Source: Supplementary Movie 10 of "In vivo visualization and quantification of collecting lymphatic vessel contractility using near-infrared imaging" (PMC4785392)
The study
The authors surgically expose the collecting lymphatic vessel under the flank skin of living, anaesthetised mice, film it with a fluorescence stereomicroscope, and develop ways to measure its pumping and its response to drugs applied directly onto it. Many of their films use a near-infrared tracer infused into the inguinal lymph node.

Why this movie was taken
It is the vehicle control for tests of a contractile agonist, prostaglandin F2α, on vessels not perfused with tracer. The mouse is Prox1-GFP: GFP (shown in grey) marks lymphatic endothelial cells, strongly in their nuclei, and the paper says lymphatic valves express more of it. Surrounding tissue has green autofluorescence. Single view, 63x magnification, about 8 min; the printed clock is hours:minutes:seconds. At 2 min, 40 µL of 0.1% DMSO is added onto the vessel. Playback is 30x normal speed. Scale bar 200 µm.

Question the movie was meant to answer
Do the vessel's contractions, its width (tone) or its valve activity differ before and after the vehicle is added at 2 min, and if so, how?

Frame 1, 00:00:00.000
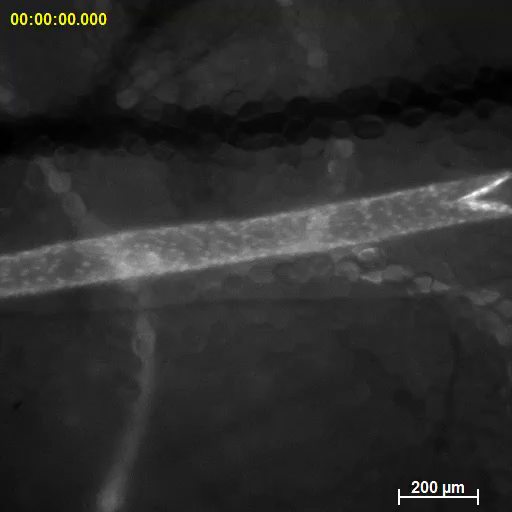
A collecting lymphatic vessel crosses the exposed flank tissue as a tube roughly 105–110 µm wide. Prox1-GFP outlines its walls and speckles its surface with endothelial nuclei. The lymphatic muscle around the endothelium is unlabelled, so its activity must be read from wall movement. In such vessels, muscle pacemaking typically drives brief phasic contractions on top of a sustained tone, while one-way valves stop backflow between segments. The strongly GFP-positive V at one end is a valve. Its two leaflets run from near opposite walls and converge toward the midline, so lymph probably travels in the direction the tip points, into the long visible segment. Rounded adipocytes lie alongside, and the dark band is probably a blood vessel absorbing light. The brighter patches on the lymphatic line up with faint strands continuing outside it, suggesting overlapping autofluorescent tissue rather than more valves.

The experiment asks whether 0.1% DMSO, or simply adding 40 µL of fluid, changes pumping, tone or valve activity. This is the untreated baseline. The vessel is open and fairly even in calibre, with no local constriction, but one frame cannot say where it stands between full filling and contraction, or establish valve closure, contraction rate or flow.

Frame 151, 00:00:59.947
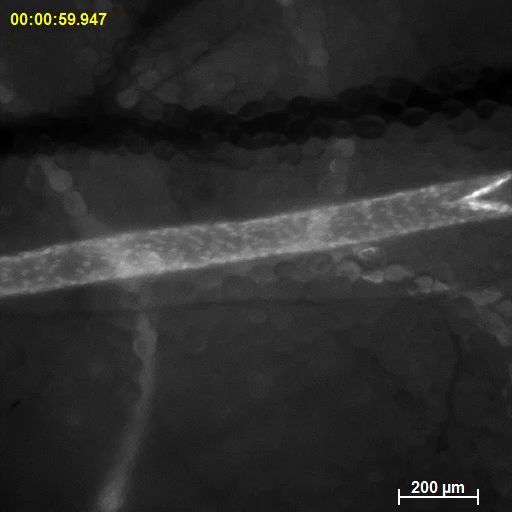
The lymphatic muscle beats rhythmically throughout this first minute. The vessel narrows and refills seven times, about every 8.4 s (7.2–9.6 s between beats), and the minute ends at the narrowest point of the seventh contraction. In the middle of the segment a typical beat takes the tube from about 117 to 101 µm, roughly 13%. Both Prox1-GFP-marked walls move inward together each time, while the adipocytes alongside move by no more than about 1 µm in this rhythm, so the muscle is shortening around the tube rather than the tissue shifting. Each contraction takes about 3 s and the refilling about 5 s, and each returns to the same wide calibre, so resting tone is steady.

The beats appear along the whole visible millimetre within one 0.8 s view, as expected if the muscle cells are electrically coupled. In isolated mouse lymphatics each contraction follows a nearly synchronous calcium rise in the muscle cells (PMC10473772); the same probably happens here. The beats are shallower close to the valve, and the leaflets keep their converging V through every one, with no opening or closing. This regular rhythm is the baseline against which the vehicle must be judged.

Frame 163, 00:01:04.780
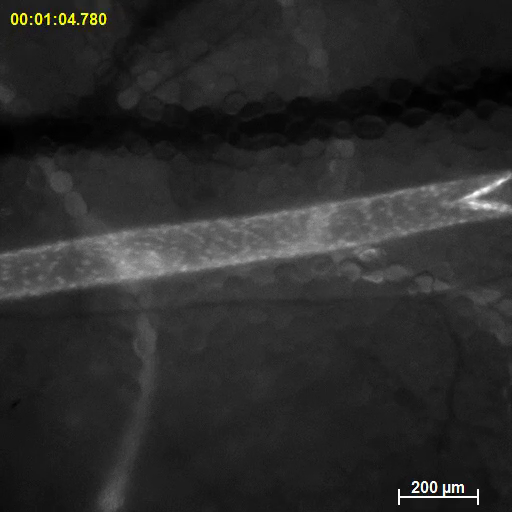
The lymphatic muscle is relaxing and the segment is refilling after the contraction that ended the first minute. Over about 5 s the Prox1-GFP-marked walls move apart from about 98 to 118 µm in the middle of the segment, and from about 104 to 118 µm in the part farthest from the valve. The endothelial nuclei spread with the wall, while the neighbouring adipocytes barely move, so the vessel itself is widening. This brings it back to the full calibre reached between earlier beats and completes an ordinary phasic cycle rather than a change in tone.

Muscle calcium probably falls during this phase, letting luminal pressure and wall elasticity reopen the tube. In other collecting vessels, relaxation is likewise a smooth refilling phase. The widening is smallest next to the valve. The lymph's route is not visible, and the valve leaflets keep the same converging V while the segment fills. This is spontaneous pumping before the vehicle, so it belongs to the baseline.

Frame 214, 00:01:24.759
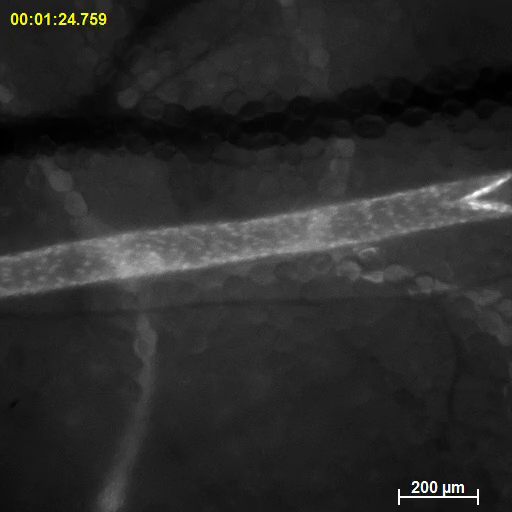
The lymphatic muscle keeps up its rhythm: the segment contracts at about 1:08 and again at 1:17, refilling fully each time, and is close to the bottom of a third contraction at the end of this interval. In this last beat the middle of the vessel goes from about 117 to 98 µm, roughly 15%, and the part farthest from the valve narrows by a little under 10%. Both Prox1-GFP-marked walls move inward and the endothelial nuclei crowd together, as expected if the unlabelled muscle shortens around the tube.

Because the segment regains its full width between contractions, this is phasic pumping at the same interval of about 8–9 s as in the first minute, not a sustained rise in tone. Muscle calcium is probably rising in each narrowing phase and falling in each refilling.

Calibre changes least near the valve, by about 5%. The leaflets keep their converging V through all three contractions, without opening or closing. The vehicle is not yet on, so this remains spontaneous baseline pumping.

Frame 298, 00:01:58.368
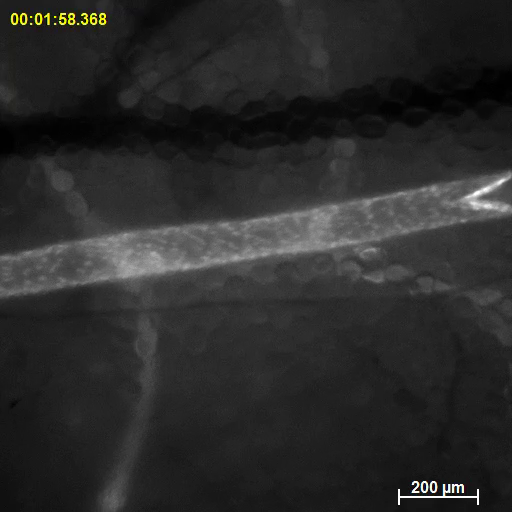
The lymphatic muscle goes on beating up to the moment of treatment. The segment refills by about 1:31, contracts at 1:33–1:34, is wide again at 1:47, contracts at 1:52 and is well into another contraction at 1:58. Illumination is lost from about 1:40.8 to 1:45.6; the spacing of the beats on either side suggests that one contraction is hidden there. At 1:52 the middle of the vessel narrows from about 116 to 97 µm, roughly 16%, with both Prox1-GFP-marked walls moving inward.

The baseline is therefore regular pacemaking at about seven beats per minute, each beat narrowing the middle of the vessel by some 9–17% from a wide calibre near 117 µm that does not drift. Muscle calcium probably rises and falls with it. The valve leaflets keep their converging V throughout, so the vessel is contracting without visible valve cycling.

Because the vessel is contracting just before the vehicle, a comparison with this single moment could mistake ordinary refilling for dilation; the whole beat cycle is the fairer reference.

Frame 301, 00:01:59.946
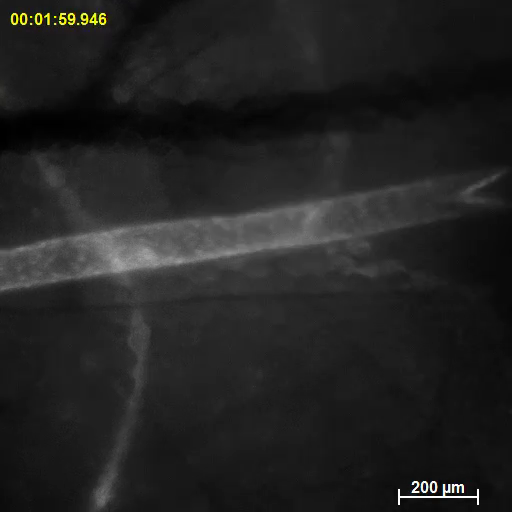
The vehicle is probably being applied now, just as the lymphatic muscle reaches the end of an ordinary contraction. The middle of the vessel is at its narrowest, about 98 µm, at 1:59.2, seven seconds after the previous beat's narrowest point, so this beat belongs to the existing rhythm and is not a response. In the last view the Prox1-GFP signal weakens first around the valve and then along the segment, while the endothelial nuclei blur. The neighbouring adipocytes and tissue strands fade with them, so something, probably the pipette or incoming fluid, is blocking and bending the light. Endothelial cells could not lose GFP protein this quickly, so the dimming says nothing about Prox1 promoter activity.

The lymphatic and its surroundings also shift together by roughly 15–20 µm, from mechanical disturbance or refraction through the changing fluid surface. The valve leaflets still converge, and the apparent thinning of one leaflet follows the shading rather than showing opening. The fluid could itself cool or stretch the muscle and alter pacemaking, but any such effect needs later, clearer views to judge.

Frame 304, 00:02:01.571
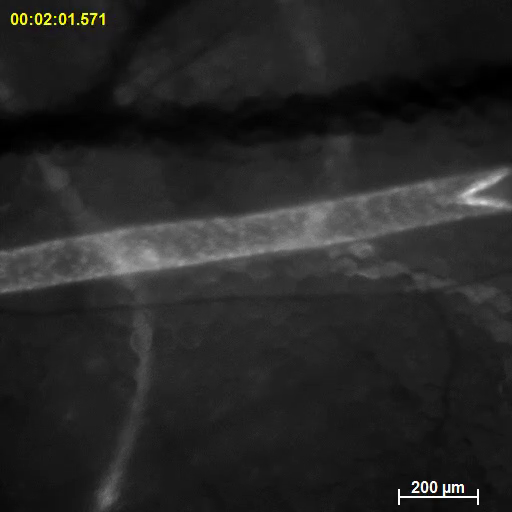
The lymphatic vessel comes through the application near the narrow end of its beat, just beginning to relax, and the disturbance triggers no extra contraction. Within about 0.8 s the Prox1-GFP signal returns at the valve and along the nearby wall, together with the surrounding adipocytes, and the endothelial nuclei are sharper by 2:01.6. Protein synthesis could not restore GFP this fast, so the recovery supports the earlier reading that something briefly blocked the light, probably the pipette or incoming fluid.

The walls of the middle segment are about 101–104 µm apart and have widened by at most a few micrometres, as expected early in refilling, although blur limits the measurement. The vessel and neighbouring tissue settle together by several micrometres, a passive shift rather than muscle shortening. Both valve leaflets are clear again and keep the V they had before, confirming that the apparent thinning was shading, not opening.

If the vehicle has just landed, DMSO has had little time to reach the muscle. This excludes only an obvious instant reaction to touch or fluid; a slower change in pacemaking or tone remains possible.

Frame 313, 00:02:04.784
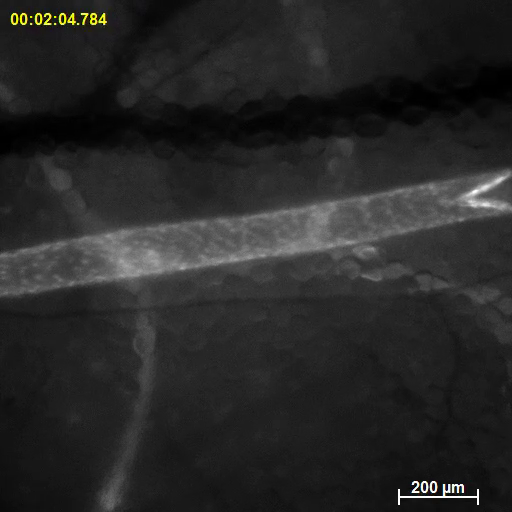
The lymphatic muscle relaxes and the segment refills in the first seconds after the probable vehicle addition. The Prox1-GFP-marked walls of the middle segment move apart from about 104 to 114 µm by 2:04.8, close to the full calibre reached between baseline beats, and the part farthest from the valve widens from about 109 to 115 µm. The image is sharpening at the same time, which would make the edges look tighter rather than wider, so the widening is real. It completes the beat that was under way when the fluid arrived and is not a dilation caused by the vehicle.

Meanwhile the vessel, the adipocytes and the adjacent strands shift together by roughly 10 µm, probably as the tissue or fluid layer settles. Endothelial nuclei, nearby adipocyte outlines and both valve leaflets become crisper together, which points to improved focus rather than more GFP. The leaflets look thinner for the same reason and keep their V.

Pumping has therefore survived the touch and the fluid so far; whether the next beat comes on time is the test of pacemaking.

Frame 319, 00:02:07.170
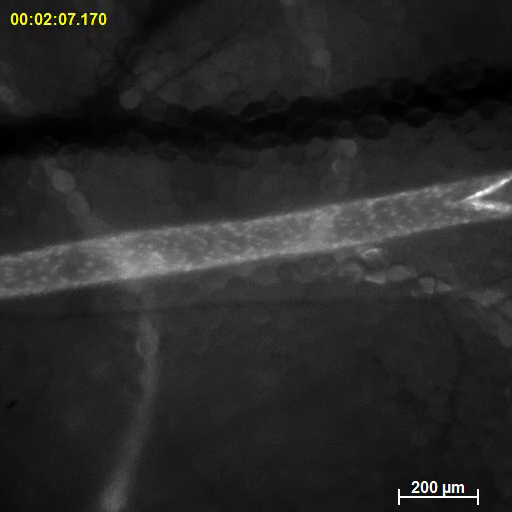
The lymphatic muscle contracts again, the first full-sized contraction begun since the probable vehicle addition. After peaking near 116 µm at about 2:05.6, the middle of the vessel narrows to about 103 µm by 2:07.2, a loss of roughly 10%, and the part farthest from the valve from about 115 to 109 µm. Both Prox1-GFP-marked walls move inward relative to the adipocytes, which drift by only a few micrometres with the whole field, so this is circumferential shortening and not tissue movement.

Muscle calcium is probably rising in an ordinary phasic beat: the narrowing is no larger than the untreated ones and develops at the same speed. Pacemaking has thus survived the fluid addition, and nothing suggests that DMSO triggered the beat or raised tone.

Near the valve the tube narrows by only about 5%, as before. Both valve leaflets move with the surrounding tissue and keep their V through the contraction, with no opening or closing.

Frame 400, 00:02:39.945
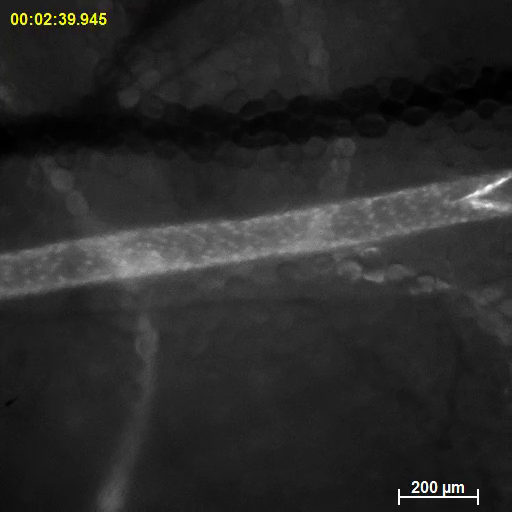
The lymphatic muscle keeps beating at full depth after the vehicle, but a little more slowly. The contraction under way at 2:07 bottoms at about 2:08.5, and further contractions reach their narrowest at about 2:19, 2:28 and 2:39, with the segment refilling to its usual 117 µm or so between them. The middle of the vessel narrows by roughly 10–15% each time, within the untreated range, and the wide calibre is unchanged, so tone has not shifted.

Since the fluid arrived, the beats have come about 9–11 s apart, against 8.4 s before it. Small drops in muscle temperature, or a change in the vessel's filling, slow pacemaking in other lymphatics (temperature effects are reviewed in PMC7763507), so the fluid itself could be the reason; an effect of DMSO cannot be excluded from one vessel.

Just before 2:40 the vessel and its neighbours jump sideways together by several micrometres, a passive disturbance that leaves wall separation unaffected. Both valve leaflets keep their converging V through all four contractions.

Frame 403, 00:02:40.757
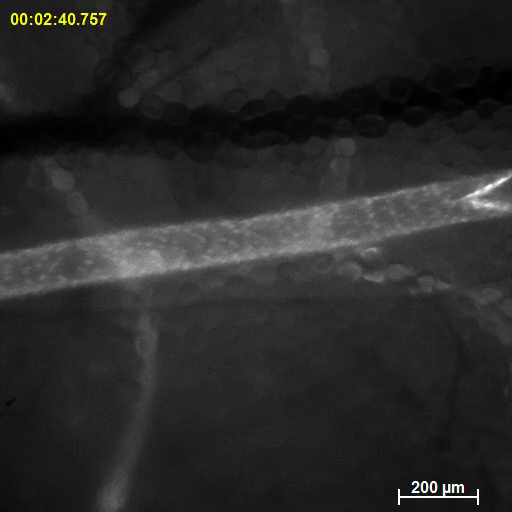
The lymphatic muscle is starting to relax: this pair catches the first second of refilling after the contraction that was deepest at about 2:39. The Prox1-GFP-marked walls of the middle segment move apart by about 3–4 µm, from roughly 102 to 106 µm, and by about 2 µm far from the valve. The neighbouring adipocytes stay in place to within a micrometre, so the vessel itself is widening, slowly, as at the same stage of earlier beats.

The adipocytes also gain slightly crisper outlines, a small focus change following the sideways jump of the field just before this moment. That alters how sharp the nuclei look without any muscle shortening, so wall separation is the better evidence for the beat.

Both valve leaflets keep their converging V, with no opening or closing. About 40 s after the probable vehicle addition, pumping continues and tone remains within the baseline range.

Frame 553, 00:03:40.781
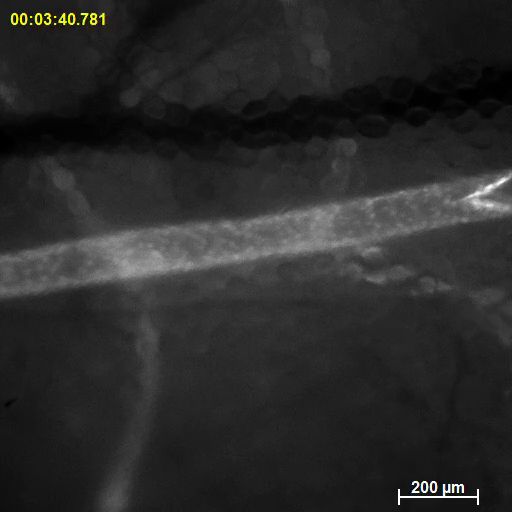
The lymphatic muscle beats regularly through the next minute and recovers its earlier pace. The vessel contracts seven times, at about 2:50, 2:57, 3:06, 3:14, 3:25, 3:33 and 3:41. The first interval is still long, about 10 s, but those that follow average about 8.5 s, the pre-vehicle value. The narrowing at 3:41 is the bottom of the last of these beats. In the middle of the segment the Prox1-GFP-marked walls move from about 117 to 103 µm in a typical beat, roughly 12%, slightly less than before the vehicle; a softer focus in this minute could account for that difference.

The wide calibre between beats is the same as in the baseline, so about 100 s after the probable vehicle addition there is no sustained constriction or dilation. DMSO has now had longer to diffuse into the thin wall, which makes this more informative than the first seconds were: the vehicle probably leaves both pacemaking and resting force of the muscle largely unchanged, and the earlier slowing was transient. The valve leaflets keep their converging V throughout, with no opening or closing.

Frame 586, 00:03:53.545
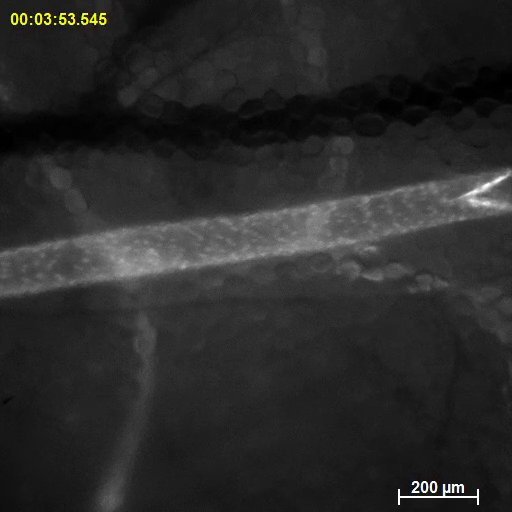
The lymphatic muscle completes a full pumping cycle in these 13 s. From the contraction at 3:41 the segment refills to its wide calibre by about 3:46, contracts again to its narrowest at about 3:49, and has refilled by 3:53. In the middle of the vessel this takes the Prox1-GFP-marked walls from about 117 to 103 µm and back to 116 µm, a beat of ordinary size and timing. Nearly two minutes after the probable vehicle addition the vessel therefore shows phasic pumping on an unchanged tone, with neither sustained constriction nor dilation.

The endothelial nuclei now resolve as separate, mostly elongated spots, but adjacent adipocytes sharpen too and the tissue shifts with the vessel by about 10 µm, mostly in two sudden steps. This is better focus, not a rise in GFP or a change in nuclear shape, and it does not change the distance between the walls. Both valve leaflets hold their V through the contraction and the refilling, so this beat runs without visible valve cycling.

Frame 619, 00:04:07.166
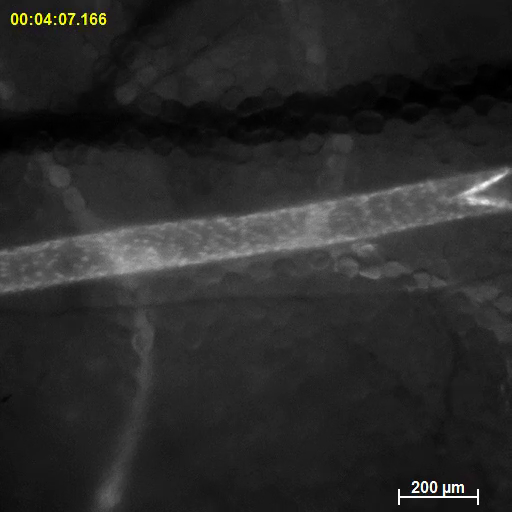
The lymphatic muscle contracts twice in this interval, at about 3:56 and 4:05, and is beginning to relax from the second contraction by 4:07. The segment refills fully in between. In the middle of the vessel the Prox1-GFP-marked walls close from about 115 to 99 µm, roughly 14%, and have reopened to about 103 µm at the end, so the narrower tube at 4:07 is a vessel early in refilling rather than one starting to contract. The nearby adipocytes drift several micrometres in one direction while the two walls move toward and away from each other, so tissue drift cannot explain the change.

Muscle calcium probably rises and falls with each beat. The beats come about 8 s apart and are no larger than some of the untreated ones, so about two minutes after the vehicle pacemaking continues at its usual pace, with no sign of higher tone. Both valve leaflets keep their converging V through both contractions, with no opening or closing.

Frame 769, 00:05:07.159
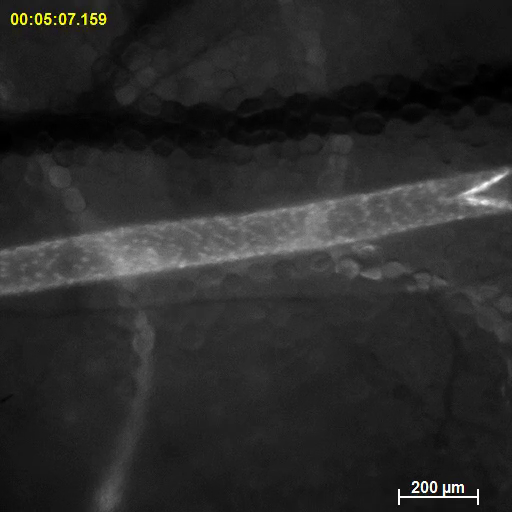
The lymphatic muscle beats steadily, contracting seven times in this minute, about every 8 s, with full refilling after each. In the middle of the segment the Prox1-GFP-marked walls close from about 114 to 98 µm, roughly 14%. The deepest beats, at about 4:22 and 4:47, bring the middle to about 95 µm and the part farthest from the valve to about 100 µm, still only slightly beyond the strongest untreated contractions. By 5:07 the vessel is back near 114 µm.

Muscle calcium probably cycles with each beat. Three minutes after the vehicle, the wide calibre lies within 2–3% of the baseline value, too small a difference to separate from changed focus, so there is no meaningful rise or fall in tone. The pace, if anything, is a little faster than the 8.4 s interval of the untreated vessel. Both valve leaflets keep their converging V through all the contractions, so valve activity shows no detectable difference from baseline.

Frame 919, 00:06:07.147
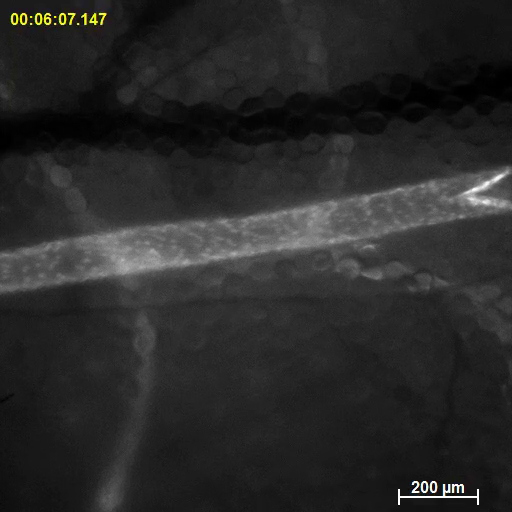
The lymphatic muscle contracts eight times in this minute, about every 8 s, and the interval ends near the bottom of the last contraction. Between beats the segment refills to about 114–115 µm, and in each beat its middle closes by roughly 11–16%. In the final one the middle narrows to about 99 µm and the part farthest from the valve to about 106 µm. Both Prox1-GFP-marked walls move inward while the neighbouring adipocytes stay nearly still in this rhythm, so circumferential shortening explains the narrowing.

Four minutes after the vehicle, the muscle swings between nearly the same wide and narrow limits as before it, and at nearly the same pace. This is continued pacemaking at unchanged tone, with muscle calcium probably cycling as before. As in the baseline, the wall moves least near the valve, and both leaflets keep their converging V in every beat, with no opening or closing.

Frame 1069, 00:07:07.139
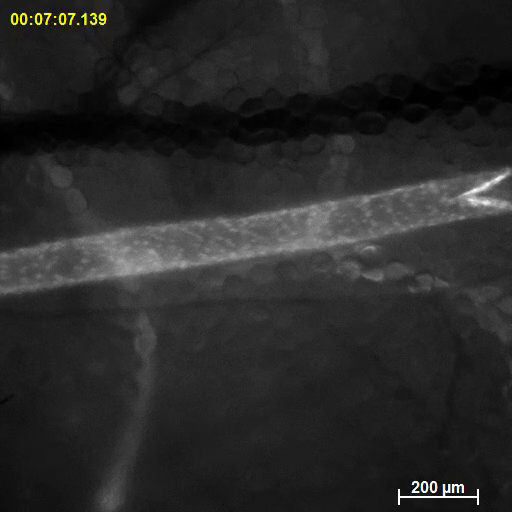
The lymphatic muscle refills from the narrowing at 6:07 and goes on to contract seven more times in this minute, about every 8 s. In the middle of the segment each beat takes the Prox1-GFP-marked walls from about 116 to 99 µm, roughly 15%, and the vessel regains its wide calibre after each. By 7:07 it is partway through another refilling, at about 109 µm. Both walls take part in every beat.

Five minutes after the probable vehicle addition, the wide calibre is still that of the untreated vessel, which argues against a slow effect of DMSO on tone as well as an immediate one. The pace and depth of the beats are also maintained, so muscle pacemaking, and probably the calcium cycle that drives it, tolerates the vehicle. Both valve leaflets keep their converging V, with no opening or closing.

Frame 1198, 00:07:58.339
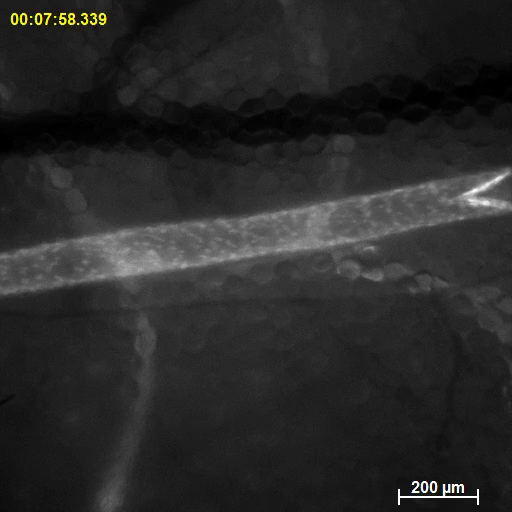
The lymphatic muscle is still pumping rhythmically nearly six minutes after the probable vehicle addition. In the last 50 s the vessel contracts six times, about 8.3 s apart, its middle closing from about 114 to 96 µm, roughly 16%, and it is entering another contraction as the film ends. The wide calibre is only about 2% below the untreated value, so tone is essentially unchanged, and the beats are at least as deep as before.

Taken together, the vessel beat about seven times a minute before the vehicle, slowed to about six for the first 50 s after it, and then ran at slightly over seven. The transient slowing may come from cooling or disturbance by the fluid. That is what a vehicle control needs: a large, lasting constriction after prostaglandin F2α could not easily be blamed on 0.1% DMSO or added fluid. Through more than 50 recorded contractions the valve leaflets keep one fixed V, so this unperfused vessel squeezes without visible valve cycling, both before and after the vehicle.

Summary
A collecting lymphatic vessel moves lymph by rhythmic contraction of its muscle, while valves limit backflow. Here the muscle is unlabelled, so movement of the Prox1-GFP-marked endothelial walls reports its activity. Before the vehicle, the vessel beat regularly, about every 8.4 s (seven per minute). In each beat the middle of the segment narrowed from about 117 to 101 µm, some 13%, in about 3 s and refilled in about 5 s. The beats appeared along the whole visible millimetre within one 0.8 s view.

Fluid probably arrived around 2:00, at the narrow end of one of these beats, when the light was briefly blocked and the tissue shifted. The vessel refilled by 2:05 and beat on. The next five intervals, to about 2:50, averaged 10 s; the rhythm then returned to about 8.5 s and settled at about 8.1 s until the end. Beats stayed about 12–16% deep. The valve leaflets kept the same V throughout.

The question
The movie answers all three parts for this one vessel. Contractions continue without a pause. Their rate falls from about 7 to 6 per minute for 50 s after the addition, recovers within a minute, and ends at about 7.4 per minute. Their depth is similar or slightly greater late on (about 13% before, 14–16% in the last four minutes). Tone is unchanged: the wide calibre between beats is about 117 µm before, 117 µm in the first two minutes after, and 114–116 µm later, a difference of 1–3% that changed focus could produce. Valve posture does not change in either period. About 5 s of baseline (1:40.8–1:45.6) are dark, probably hiding one beat.

The authors' film of the same vessel with 60 µmol/L prostaglandin F2α shows what a response looks like: the vessel narrows by more than a third, and from about 3 min the valve leaflets repeatedly snap together into one bright streak. Neither happens with DMSO. The vehicle therefore has no large or lasting effect here, but the movie is one vessel of the three tested.

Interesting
1. The vessel contracts more than 50 times, yet the valve never leaves its V. In the prostaglandin film the same V turns into a closed streak, so the V is probably the open, resting posture and its lines are movable leaflets rather than fixed attachments. Shallow beats in a poorly filled vessel may create too little back-pressure to shut it; the authors likewise report that infusing tracer enlarged contractions and activated a valve. I am confident that the valve does not cycle, moderately so about the cause. Filling the vessel in steps while filming valve and diameter would test it.

2. The wall moves least near the valve: about 5% per beat within roughly 0.25 mm of it, against about 13% in the middle, before and after the vehicle. In mouse collecting lymphatics, muscle cells at valve sites are largely not circumferential (PMC10473772), which would weaken narrowing there; leaflet attachments could also stiffen the wall. I am confident of the difference within this segment, less so of its cause, as only one side of the valve is seen. Smooth muscle actin staining of the filmed segment would test it.

3. The beat slowed for about 50 s after the fluid, with intervals of 8.8–11.2 s against 8.4 ± 0.6 s. Small temperature changes alter lymphatic contraction frequency (PMC7763507), so cool fluid is a likely cause, but DMSO, stretch or chance are possible. The authors' film of DMSO on another, perfused vessel shows no clear slowing, so confidence is low that this is general. Adding warmed and room-temperature saline, with and without DMSO, would separate these.

